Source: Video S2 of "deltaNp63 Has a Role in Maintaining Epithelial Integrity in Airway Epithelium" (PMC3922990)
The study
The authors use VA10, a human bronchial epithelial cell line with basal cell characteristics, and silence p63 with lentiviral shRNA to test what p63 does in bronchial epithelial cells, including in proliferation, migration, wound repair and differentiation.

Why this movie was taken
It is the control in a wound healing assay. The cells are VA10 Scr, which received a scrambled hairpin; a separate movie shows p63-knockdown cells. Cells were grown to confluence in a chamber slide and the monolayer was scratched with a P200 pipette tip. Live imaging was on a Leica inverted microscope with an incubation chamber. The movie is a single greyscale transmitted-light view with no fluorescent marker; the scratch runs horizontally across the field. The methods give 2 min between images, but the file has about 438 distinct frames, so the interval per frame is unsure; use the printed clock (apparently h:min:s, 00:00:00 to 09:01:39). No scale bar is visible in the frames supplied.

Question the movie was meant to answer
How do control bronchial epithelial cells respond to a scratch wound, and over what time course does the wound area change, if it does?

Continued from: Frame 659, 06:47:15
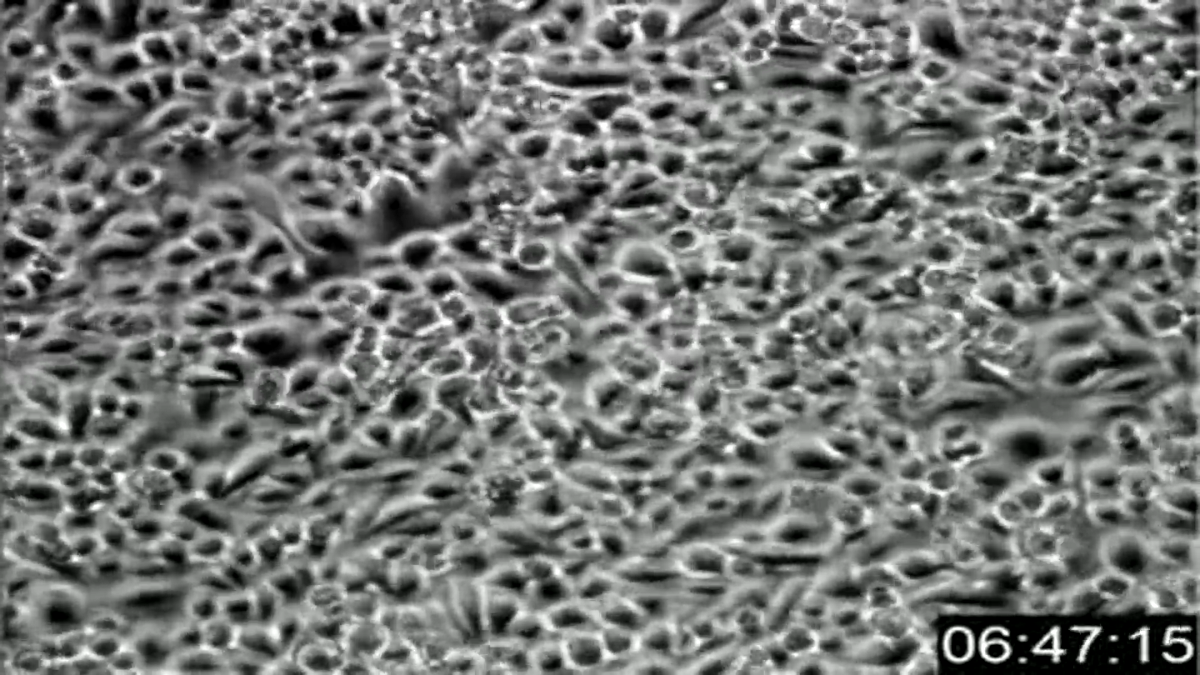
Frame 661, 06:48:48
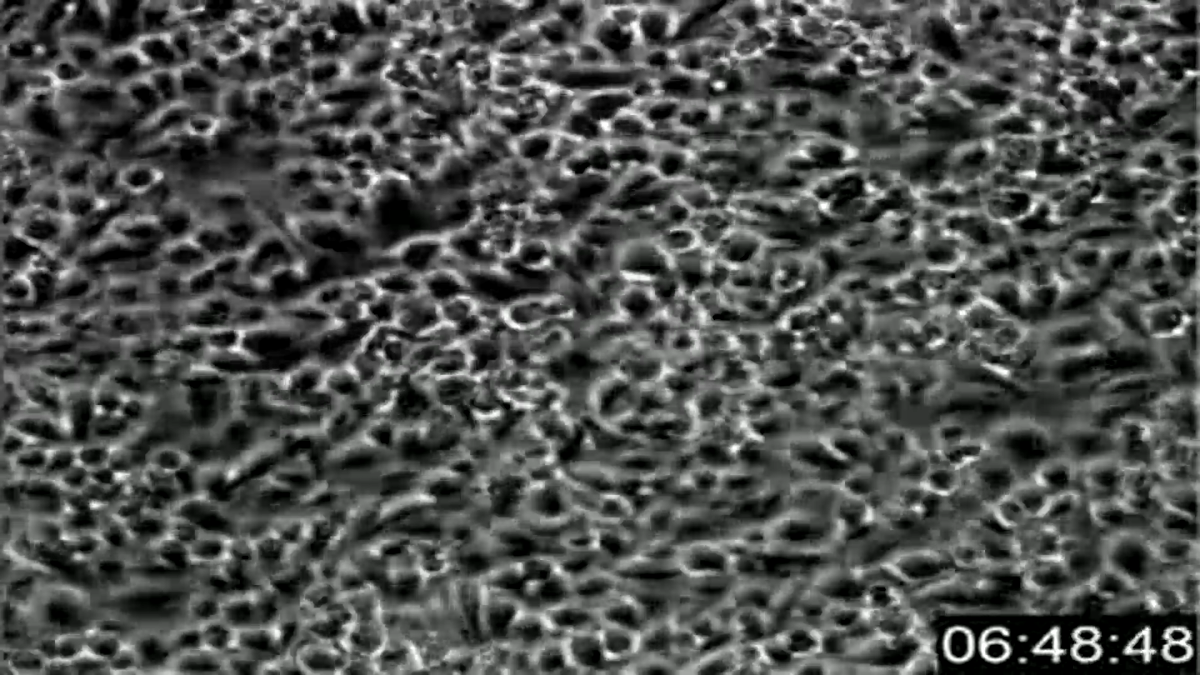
The VA10 sheet shows no clear change over these 90 seconds. Cells beside the flat patch near the field's end keep their neighbours and positions, including the stretched cells along it and the compact group just below. The patch itself neither clearly widens nor fills. The broad cell beside the granular cluster also stays put. The field-wide darkening and blocky loss of detail are imaging effects, so they should not be read as cells flattening, detaching or dying.

This stability fits a joined sheet whose rearrangements, as seen earlier, take many minutes. Cells probably still remodel adhesions and pull on one another, but without a free edge here that yields little net movement in so short a time. The patch's persistence suggests a lasting thin area rather than a momentary fluctuation, though a small gap is still possible. The round cell below the cluster has not visibly divided, so its fate remains open.

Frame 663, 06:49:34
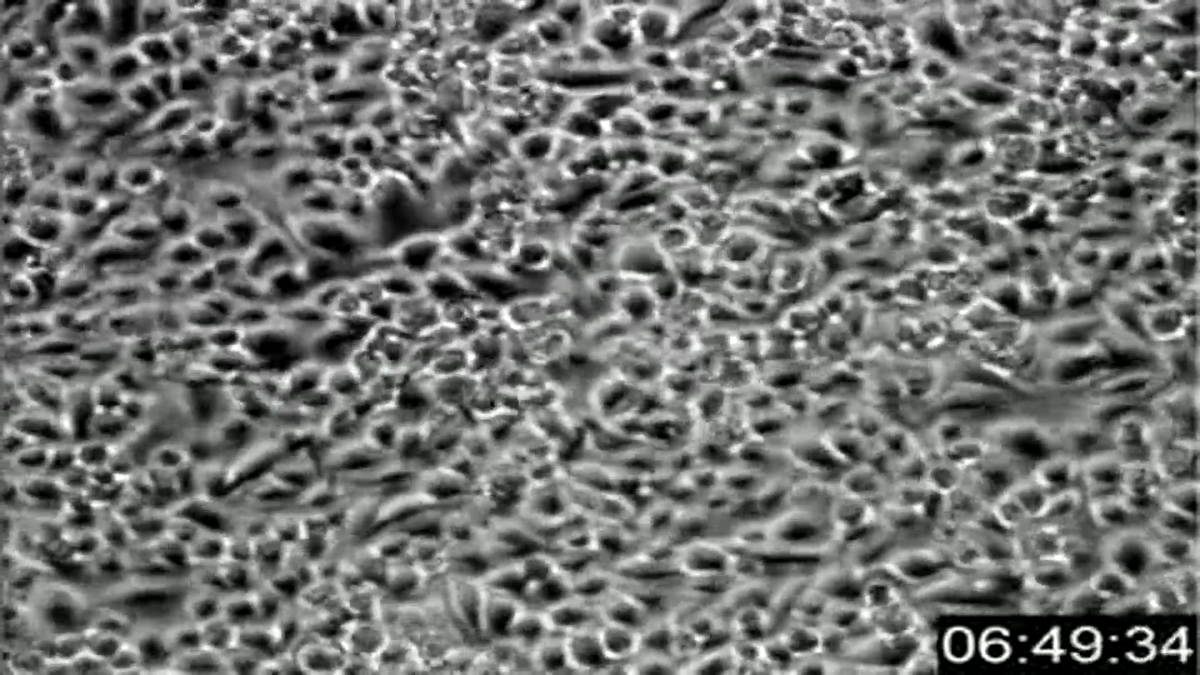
The VA10 sheet holds its arrangement over these 46 seconds. Around the granular cluster, the broad cell, the long cell border running beneath it and the crowded compact cells along the old wound all keep their places and neighbours. The field brightens again with the same cells in the same shapes, which supports the earlier reading that the darkening was an imaging effect and not a response of the cells.

The round cell just below the cluster is still round and undivided, about eight minutes after it rounded up. That is well within the usual length of mitosis in cultured epithelial cells, so division remains possible, as does weak attachment. The flat patch near the field's end also persists, with stretched cells still beside it. Cells there probably remain under local tension that is balanced across their neighbours for now, though forces cannot be seen directly.

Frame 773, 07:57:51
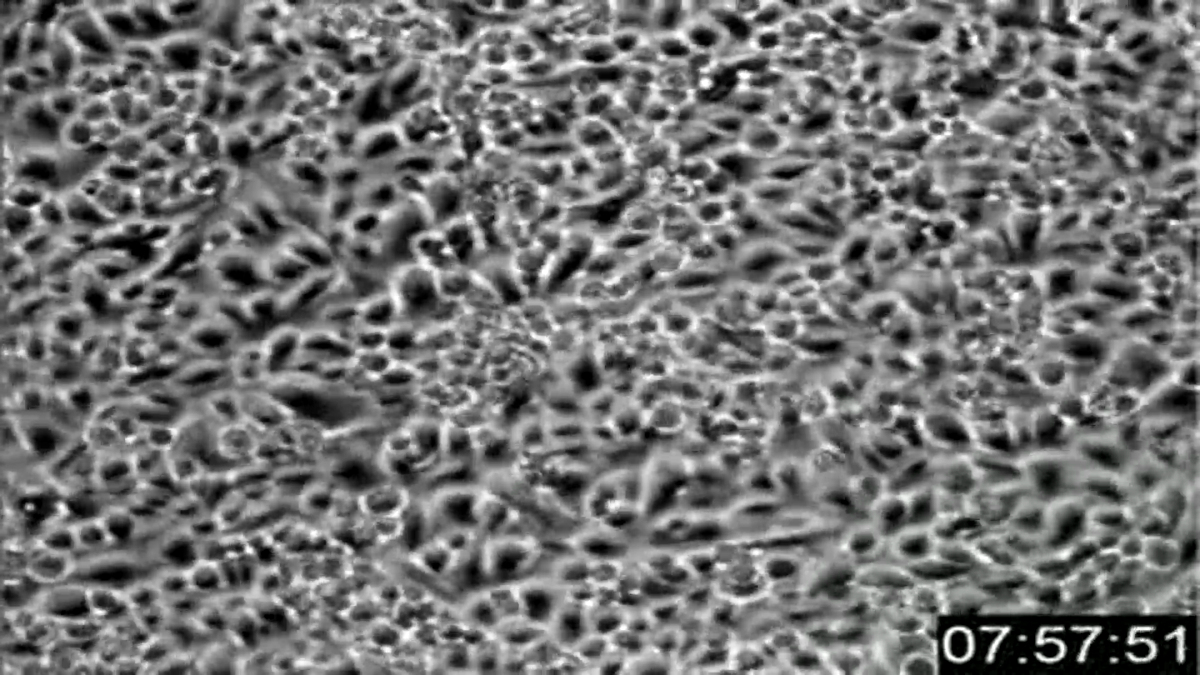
The VA10 cells keep trading crowded and stretched areas within the joined sheet. Along the old wound below the granular cluster, the crowded cells draw into a denser mass of small, bright-rimmed, granular bodies, clearest from about 07:13 to 07:36 and still present at 07:58. Cells are probably being compressed or piling up there as followers stop with no space ahead. In other epithelia crowding can trigger extrusion, but no cell is clearly seen leaving.

The flat patch near the field's end narrows from about 07:13 and is largely replaced by compact cells by 07:36, so its thin cover was lasting but not permanent. The broad cell beside the cluster gives way to smaller bodies by 07:58. Meanwhile, the lower sheet gains long, straight stretched cells by 07:36, and a broad cell or thin area appears beside the dense mass, so tension probably shifts and does not simply fade.

The round cell below the cluster is lost among its neighbours without a visible division.

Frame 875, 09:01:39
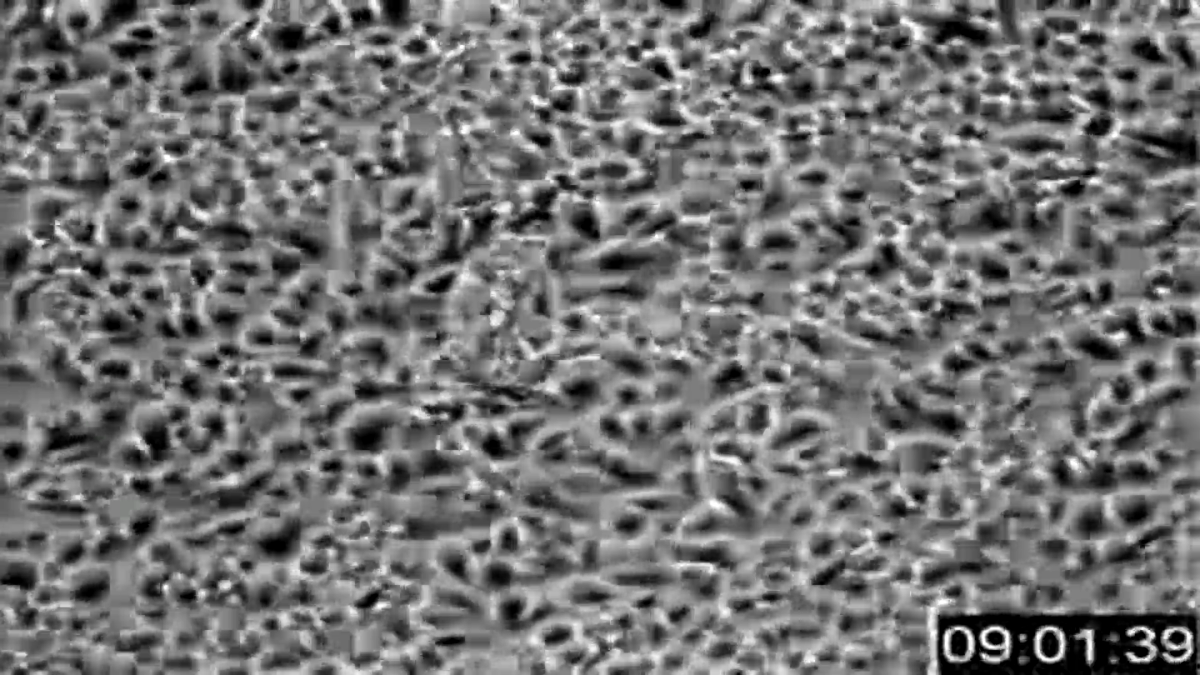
The VA10 sheet ends the movie closed but still motile: no wound-like gap reopens, while cells keep exchanging places. The dense mass along the old wound persists and tightens, and by about 08:40 to 08:50 granular bodies link it to the cluster above. By 09:00 it has drawn into an upright, bright-bordered mound. Compressed cells, piled-up cells and debris from injured cells probably all contribute. Extrusion remains possible, but no cell is clearly seen leaving.

Tension still shifts around this crowding. On one side of the mass, cells stretch into a fan by about 08:30 to 08:40, while a prominent rounded cell at the mass's edge flattens without visibly dividing. On the other side, cells draw out into a parallel row by about 08:50 that still points at the mound at 09:00, as if it were a local anchor or site of pull. The long cells in the lower sheet persist to about 08:40, then become less distinct. A granular round body below the mass lasts to 09:00, more like a damaged or dying cell than a mitotic one.

The final frame's blocky patches are compression, and the sheet is still continuous a minute earlier. Overall, these control cells covered most of the wound within about four hours, mainly by migration and spreading, then rearranged for nearly five more.

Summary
VA10 cells, a basal-like human bronchial line, repair a scratch by crawling and spreading over bare substrate while partly holding on to their neighbours. Both margins advance from the first minutes with no clear lag. By 01:06 the bare area is about a third smaller, and a group of upper-edge cells leads as a bulge. This becomes a finger, then a loose chain, while single cells also leave both edges by 02:28. The finger reaches the opposing cells by about 02:40 and splits the gap into pockets. One has nearly filled by 03:26 and the other by about 04:04 to 04:12, leaving an opening at the field's end that narrows later. The joined sheet then rearranges until 09:01, with cells exchanging neighbours, stretching, shortening and crowding. Followers behind the margins also stretch and shift toward the wound, probably pulled through junctions. A few cells divide, most clearly at about 03:04 and 05:34 and probably at 01:20 and 03:17. That is too few to fill the gap, so migration and spreading best explain the early closure.

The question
The movie answers this clearly for this field. Control cells respond by migrating inward from both margins. The bare area falls at a fairly steady rate to about half by 01:35 and a quarter by 02:29, with under a tenth left by 03:37. Most of the wound is covered by about 04:12, and no obvious wound remains at 05:28. The end opening makes the exact time of full closure uncertain, and nothing wound-like reopens by 09:00. Compression limits the 09:01 frame.

The movie answers only partly how the cells do it: lamellipodia, junctions and forces are not resolved, and divisions may have been missed. One control field cannot show what p63 contributes. The companion knockdown movie starts with a wider wound and still has bare areas at about 08:15, but one field each, with different starting widths, is not a fair rate comparison. Absolute speeds need a scale bar, and all times depend on the printed clock.

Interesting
1. One finger bridges the gap early, then space opens behind it and its cells end up with the opposite sheet (02:40 to 03:26). Junctions may yield under tension, letting cells change partners. The movement is fairly certain, the cause a guess. Imaging tagged E-cadherin, with traction mapping or altered contractility, would test it.

2. Cells keep moving for nearly five hours after most of the wound closes, with stretched areas forming and relaxing in different places. Contact may not quickly restore quiescence in these basal-like cells. The movement is clear, but without an unwounded sheet it may be normal. Tracking nuclei in wounded and intact sheets, with laser cuts to probe tension, would test this.

3. A granular cluster moves toward the wound and stalls, and a dense mass forms below it from about 07:13, tightening into a mound by 09:00. Arriving followers may compress cells, perhaps causing extrusion, though debris could contribute. Confidence is low. Confocal imaging with membrane, nuclear and caspase reporters would distinguish these.

